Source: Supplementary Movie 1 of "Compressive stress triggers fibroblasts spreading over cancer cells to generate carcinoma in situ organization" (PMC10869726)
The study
The authors enclose human colon cancer cells (HT29) and mouse fibroblasts (NIH3T3) together in hollow, permeable, elastic alginate shells, made with a microfluidic device, and follow how the two cell types arrange themselves in 3D. They compare this with co-cultures that are not enclosed.

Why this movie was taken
It is part of the basic description of the encapsulated co-culture. A single panel shows one capsule, as a merge of phase contrast (grey) and epifluorescence (green). The fibroblasts express GFP (green); the HT29 cancer cells carry no fluorescent label and are seen only in phase contrast. The alginate shell surrounds the cells. No drug or gene depletion is stated. The printed clock is in hours:min and runs from 00:00 to 66:45, about 15 min per frame. The file description says time 0 is encapsulation, but the cells are already in large aggregates in the first frame, so the clock may start later; this is unsure. Scale bar 100 µm.

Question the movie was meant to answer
How are the fibroblasts and cancer cells arranged relative to each other inside a capsule, and does this arrangement change over time?

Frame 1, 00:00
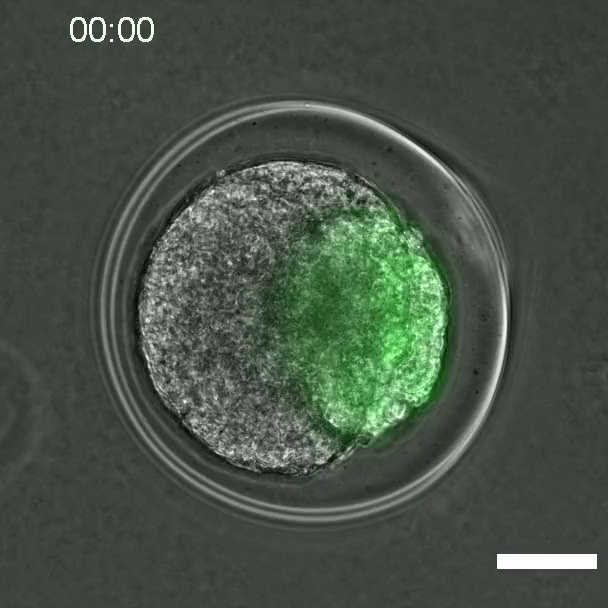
Two cell populations share a closed alginate shell whose permeable wall lets nutrients through but retains the cells, so they must organise against each other rather than spread on a dish. HT29 cells are epithelial and usually cohere through E-cadherin junctions; NIH3T3 fibroblasts are mesenchymal, contractile and matrix-producing, and express GFP here. In other mixed aggregates, differences in adhesion and cortical tension drive sorting: one population may engulf the other, or the two may stay side by side. The movie asks which arrangement these cells adopt, and whether it holds as they proliferate and the elastic shell begins to confine them.

The populations are already largely segregated. Unlabelled, presumably HT29, cells form the larger, smooth-edged mass, while GFP-positive fibroblasts form a compact lobe on one side, bulging into it. Grooves where their outlines meet suggest two cohesive bodies partly fused, each keeping its own surface tension. GFP fades toward the interface, perhaps because cancer cells overlap the fibroblasts in depth, so limited mixing cannot be excluded. A palisade-like cell layer lines the lobe's outer rim; its identity is unclear in this merge. The clear band around the aggregate, which is about 310 µm across, contains suspended specks and is probably mostly alginate wall, thicker beside the fibroblasts. Unfilled space then remains mainly in the grooves and along the knobbly lobe, so the shell is probably not yet pressing on the tissue all round.

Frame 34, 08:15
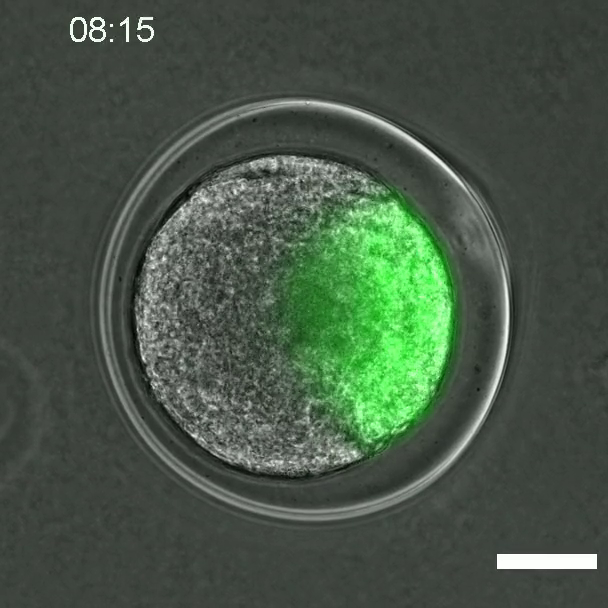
The two cell populations are merging into one smooth, round body while staying segregated. Over these eight hours the grooves between them fill in gradually, and the fibroblast lobe loses its knobbly surface. Its outer palisade gives way to a flattened margin, with GFP now reaching the rim. The aggregate widens only slightly, by roughly 3%, and the capsule by less than 1%, so the cells are mainly filling leftover space, probably through proliferation and rearrangement.

The near-circular outline suggests that the tissue is being moulded by the inner wall, though surface tension and fibroblast contractility could also round it. Specks in the clear band hardly move while the tissue edge advances, as if embedded in alginate. This supports reading the band as wall, against which confinement may be starting.

The fibroblasts still occupy one side, spreading slightly along the periphery without enveloping the HT29 cells. Total GFP rises by about 40%, but it flickers randomly from frame to frame, so it cannot by itself show fibroblast growth.

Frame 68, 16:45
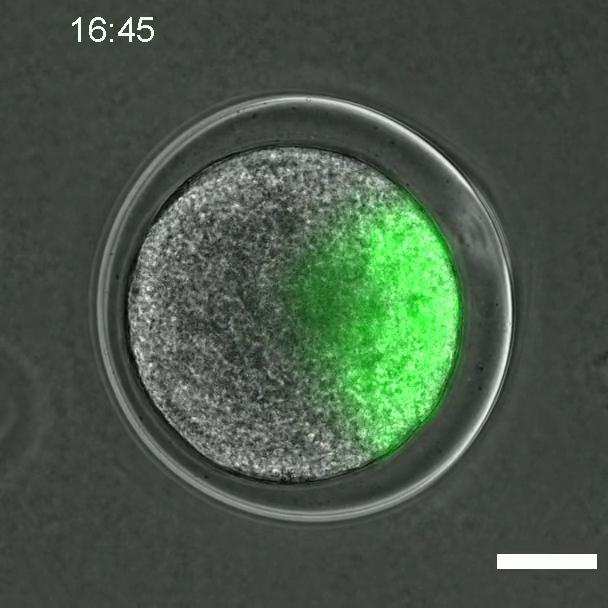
The growing tissue now appears to be loading its shell. The aggregate widens by about 4%, to roughly 335 µm (about 13% more volume if spherical), while the capsule widens by nearly 2% and the clear band thins. Specks in that band shift slightly outward with it, as expected if proliferating cells are stretching an elastic alginate wall. This strengthens the view that the band is wall, and that the tissue has reached confluence and is probably building pressure. In comparable alginate capsules, tissue that reaches the inner wall deforms the shell, which pushes back (PMC8274916).

The last notch where the two populations meet at the margin closes, and the tissue then fits the wall smoothly. Segregation persists: GFP-positive fibroblasts remain a one-sided cap, neither enveloping the HT29 mass nor visibly dispersing into it. The cap itself begins to flatten, its depth falling from about 130 to 110 µm when frames of similar GFP brightness are compared. The fibroblast territory does not enlarge in the imaged outline, so the HT29 side gains essentially all of the new space. Faster HT29 proliferation is the probable reason, although fibroblast compaction or spreading out of focus could contribute.

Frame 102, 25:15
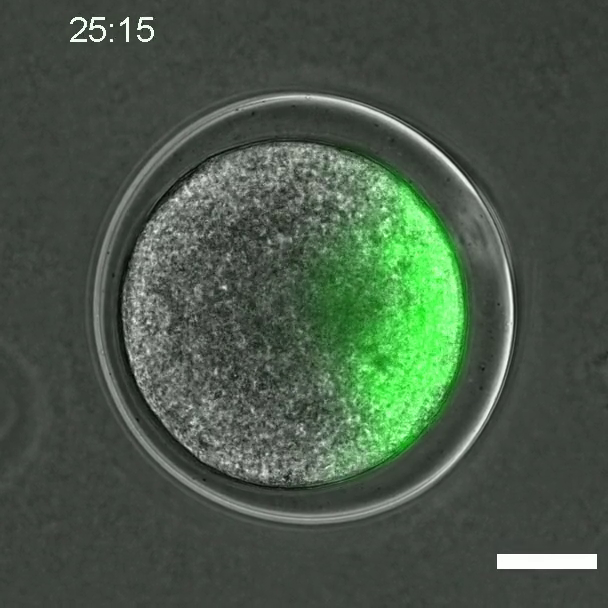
The fibroblasts are shifting from a bulging cap to a thinner crescent against the shell wall, as the HT29 mass takes up more of the interior. At similar GFP brightness at both ends of the interval, the inner edge of the fibroblast territory lies about 20 µm closer to the wall, while a thin GFP rim reaches roughly 50 µm further around the periphery on both flanks. This is the first clear hint of partial wrapping, perhaps fibroblasts spreading along the HT29 surface or being flattened by HT29 proliferation. Light scattered from the cap is a weak explanation, because an equally bright cap at 16:45 had no such rim. In the study's two-photon movies of another aggregate, elongated fibroblasts do extend over the cancer-cell surface, so active spreading is plausible here.

Growth continues, adding about 3% in diameter (roughly 10% in volume), compared with 13% in the preceding interval. The wall keeps thinning and the capsule widens by about 1%, so the shell is still being stretched. The slower growth fits confinement or crowding, but measurement error is considerable.

A small GFP-poor pocket persists within the cap from about 18:15. It could be trapped HT29 cells or dying fibroblasts; otherwise segregation holds.

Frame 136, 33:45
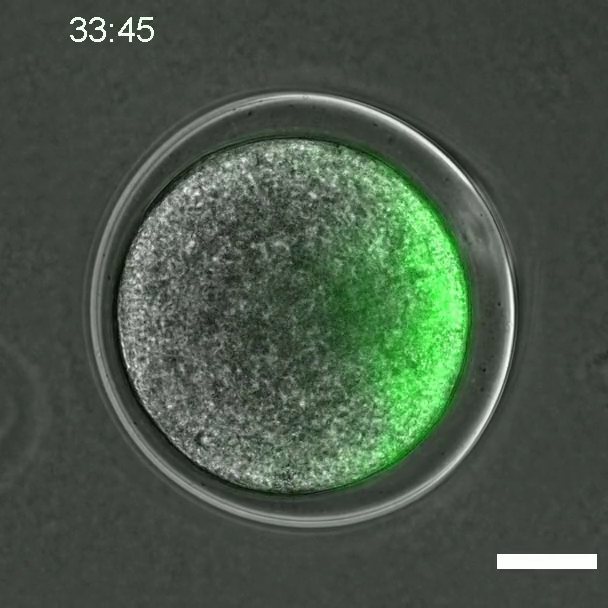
The fibroblasts are thinning further against the wall while their margins creep around the HT29 mass. The bright GFP cap is a shallower crescent, about 10 µm thinner even among frames of matched brightness, so GFP flicker does not account for the change. A faint rim now extends another 40–60 µm beyond its earlier limit and past the widest point of the aggregate on at least one flank. This favours slow spreading along the HT29-alginate boundary, at several micrometres per hour, over scattered light. The half of the HT29 surface facing away from the cap still shows no clear fibroblast layer, so the cells remain segregated side by side.

The tissue widens by 2–3% (roughly 7–8% in volume), while the wall thins slightly. Net growth therefore continues to slow, as expected if pressure or limited nutrients restrain proliferation; neither is measured here.

The GFP-poor pocket stays visible until about 31:00, then blends into the cap's uneven inner edge. It may have been an indentation of HT29 cells, so fibroblast death is not needed to explain it.

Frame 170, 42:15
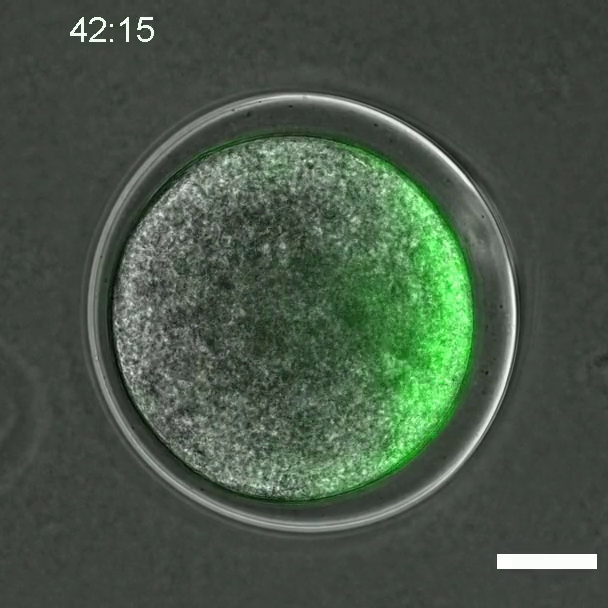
The tissue keeps loading the shell while the fibroblasts are pressed or spread into a thinner cap. The cap's inner edge moves closer to the wall chiefly along one flank, by 10–15 µm, and this holds when frames of similar GFP brightness are compared. The interface also becomes scalloped, with GFP-poor indentations that may be HT29 cells pushing in. A faint GFP rim now reaches about two-thirds of the way from the cap's centre to the opposite pole on both flanks, consistent with fibroblasts creeping along the HT29-alginate boundary. A weak GFP haze also appears over the HT29 side, where there was almost none before. It could be fibroblasts spreading over the HT29 mass above or below focus, so it does not show mixing.

The aggregate widens by about 3%, to roughly 365 µm (about 8% in volume), while the capsule's outer edge moves by about 1% and the wall thins. Growth therefore keeps to about the pace of the preceding eight hours: proliferation still outpaces cell loss, despite any confinement.

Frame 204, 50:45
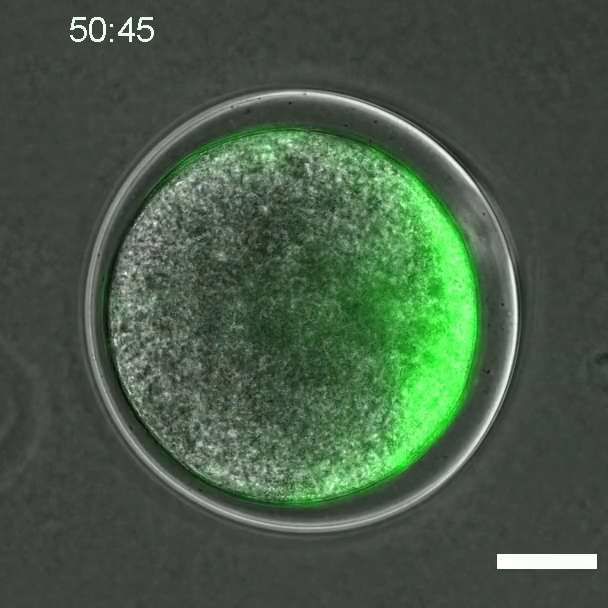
The fibroblasts appear to be extending their partial wrap around the HT29 mass, while the cap keeps thinning. Its two flanks lose roughly 10 µm of depth, though its middle changes little, and comparison at matched GFP brightness gives the same result. From about 46:30 a separate GFP patch builds up along one flank, at about a right angle to the cap and divided from it by a dimmer stretch, while the rim beyond reaches further toward the opposite pole. Light scattered from the cap should fade smoothly with distance, so this favours fibroblasts at the HT29-alginate boundary, though individual migrating cells are not resolved. The pole opposite the cap remains largely GFP-poor, so envelopment is incomplete.

On the other flank, the cap's inner edge becomes sharper, with a GFP-poor notch still next to it. This suggests that the two cell types keep a cohesive boundary rather than intermixing, although the haze over the HT29 side continues to grow and remains ambiguous. The centre of the tissue also darkens in transmitted light, as thickening, fibroblast cover or cell death could each cause.

The tissue widens by about 2%, to roughly 373 µm (about 7% in volume), while the capsule's outer edge moves only about 1%. Proliferation therefore probably continues to stretch and thin the shell.

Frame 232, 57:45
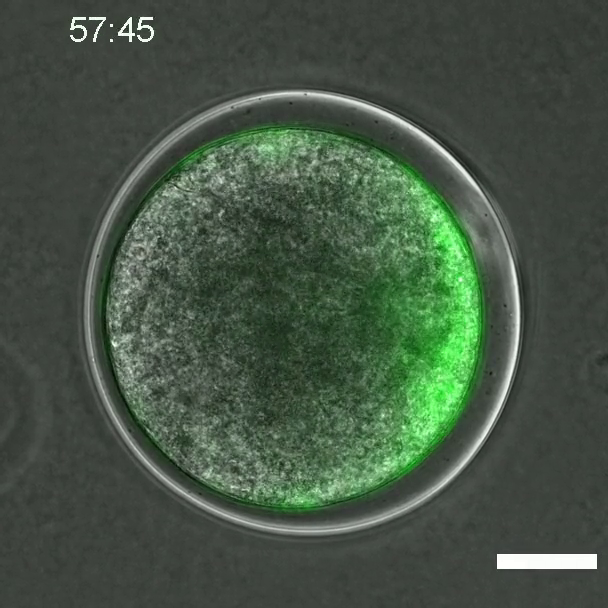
The fibroblasts keep spreading from their cap along the HT29-alginate boundary, while tissue growth continues to load the shell. The cap loses a further 5–10 µm of depth, most on one flank. Single-frame GFP flicker exaggerates this, but the loss remains when frames of similar brightness are compared.

The patch on one flank brightens in place, and from about 54:00 a second one separates from the cap on the other flank. Both stand apart from the cap across weaker stretches, so local fibroblast groups are more likely than scattered light. They may have been left behind or arrived by migration; neither route is resolved. At the pole opposite the cap, a faint GFP rim is now just detectable, brighter than the tissue inside it. The wrap is therefore beginning to close around the imaged outline, although it is thin and patchy and the two populations remain segregated.

The aggregate widens by 1–2%, to just under 380 µm (about 4–5% in volume over seven hours), while the capsule's outer edge moves by less than 1%. Net growth is slowing again, though proliferation probably still outpaces cell loss and thins the stretched wall further.

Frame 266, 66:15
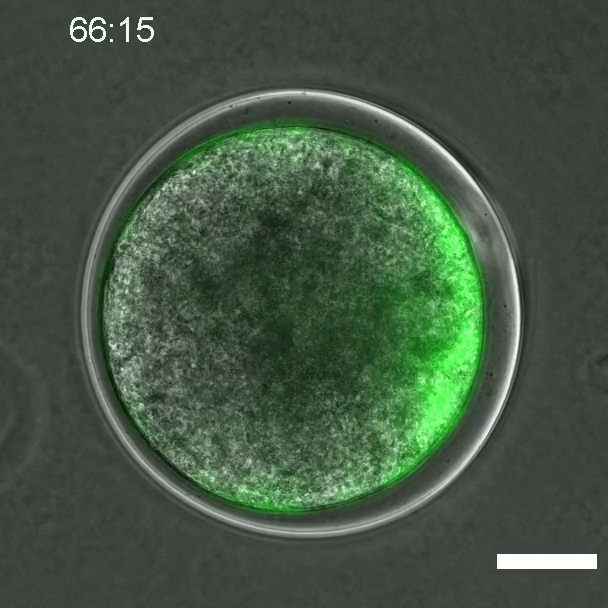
The fibroblasts are extending their patchy wrap along the HT29-alginate boundary, now with clearer evidence of movement. On one flank, the separate GFP patch shifts steadily away from the cap toward the opposite pole, by roughly 30 µm in 8.5 hours. The cap does not turn with it and the patch on the other flank stays nearly in place, so whole-aggregate rotation is unlikely, and a slow, progressive shift is not expected from flicker. Crawling along the boundary is plausible, although successive cells coming into focus could look similar. The faint rim at the opposite pole strengthens, so thin GFP now follows the whole imaged outline, although unevenly.

The cap thins a little further, with notches along its inner edge, and at matched GFP brightness its area still falls. Fibroblasts leaving it to spread, or being flattened by HT29 growth, could explain this. The two populations remain segregated, with fibroblasts peripheral and HT29 cells filling most of the interior, which continues to darken under a growing GFP haze.

The tissue widens by only about 1%, to roughly 382 µm (about 4% in volume), and the capsule by less than 1%. Growth probably still stretches the shell, but at its slowest pace so far, as confinement, crowding or limited nutrients would all predict.

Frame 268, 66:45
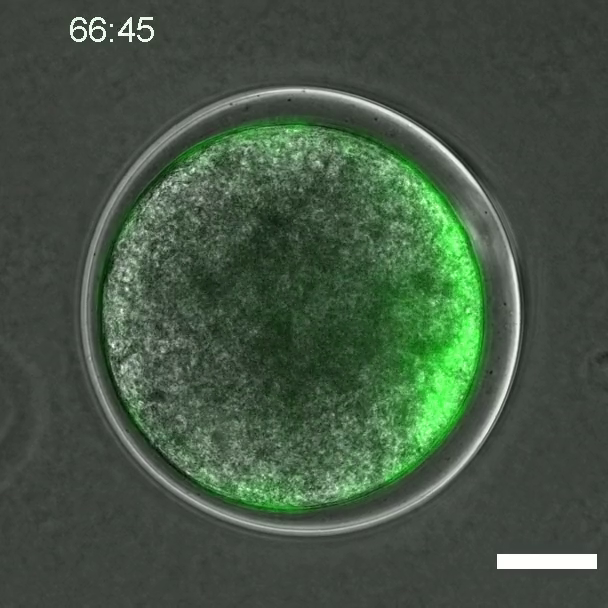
The two populations show no clear rearrangement in this half hour, as expected for an arrangement that shifts over many hours. GFP-positive fibroblasts keep their notched cap and the patches on both flanks, and the tissue and wall move together by about 2 µm, so this is drift of the whole capsule rather than migration. Any growth is too small to measure.

The movie therefore ends with the populations still segregated: HT29 cells fill most of the interior, and fibroblasts form a peripheral cap continued by a thin, patchy rim that can be followed faintly around the whole outline. Since the start, the tissue has grown about 1.8-fold in volume if near-spherical, while the cap has flattened and fibroblasts have apparently spread along the HT29-alginate boundary. HT29 cohesion, fibroblast affinity for the boundary and growth pressure could together produce this, but the movie cannot separate them. GFP haze over the interior also leaves limited mixing, or fibroblasts above or below focus, unresolved.

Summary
HT29 cells and GFP-expressing NIH3T3 fibroblasts grow as two cohesive populations in one elastic, permeable shell, so adhesion, proliferation and confinement can all shape their arrangement. At 00:00 they are already segregated: fibroblasts form a knobbly lobe beside a larger, presumed HT29 mass. By 08:15 the grooves between them are filling, and by 16:45 the tissue fits the wall smoothly, probably at confluence.

Growth then appears to stretch the shell. The tissue widens from about 310 to 382 µm over the movie (about 1.8 times the volume if spherical), while the wall thins. Net growth slows, from roughly 13% in volume between 08:15 and 16:45 to about 4% in the last eight hours. The HT29 territory gains the new space. The fibroblast cap flattens from about 08:15 to the end, fastest before about 34 h; its share of the imaged area falls from roughly 29% to 12%. Its margins extend along the HT29-alginate boundary from about 20 h. Separate GFP patches appear on one flank near 46:30 and on the other near 54:00; the second moves about 30 µm further by 66:15. A faint rim reaches the opposite pole by 57:45. Fibroblast spreading, HT29 growth pressure and differential adhesion could all contribute; neither pressure nor adhesion is measured.

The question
The movie answers it in large part. The populations stay segregated, but their arrangement changes from a side-by-side pair to a large HT29 mass with a thin, one-sided fibroblast cap and a patchy peripheral wrap. The frames at 00:00, 16:45 and 42:15 show the lobe becoming a crescent; 57:45 and 66:45 show patches on both flanks and a faint rim around the rest of the outline. The study's two-photon movies support this reading: in another aggregate, elongated fibroblasts extend over the cancer-cell surface while the interior stays separate. In its release movie, fibroblasts spread over the aggregate retract into a compact lobe within about 10–13 hours of capsule dissolution, so the spread state probably depends on the shell or its confinement.

GFP brightness flickers randomly between frames and is clipped in the brightest cap, so cap thickness is approximate, though its thinning holds at matched brightness. The widefield merge cannot separate fibroblasts above or below focus from fibroblasts mixed into the interior. Segregation predates the first frame, so the movie cannot show how it arose, and one capsule cannot show how general this is.

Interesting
First, fibroblast patches lie apart from the cap. They could be migrating groups that prefer the alginate boundary, or remnants left as HT29 cells expand. Confidence in local groups is high, in migration moderate. Cancer-associated fibroblasts can form contractile capsules that compress cancer cells (PMC10618488); whether NIH3T3 cells do so here is unknown. Sparse nuclear labelling with light-sheet tracking, with and without contractility inhibition, would test both.

Second, the wall may lose volume. From 16:45 to 66:45, the tissue widens by about 14% but the capsule's outer edge by only about 5%; assuming concentric spheres, wall volume falls by roughly a fifth. Pressure estimates for such capsules assume incompressible alginate (PMC8274916). Tissue pressure might squeeze water from the gel. Confidence is low, because the wall is uneven and its edges are optically defined. Fluorescent alginate imaged in 3D, including empty capsules, would test it.

Third, after about 34 h the centre darkens while GFP haze spreads over the HT29 side. This could reflect thicker or dying tissue, plus fibroblasts covering the HT29 mass out of focus, as the two-photon movies make plausible. Darkening is clear, but its cause is very uncertain. Cleared sections stained for GFP, hypoxia and cleaved caspase-3 would tell.

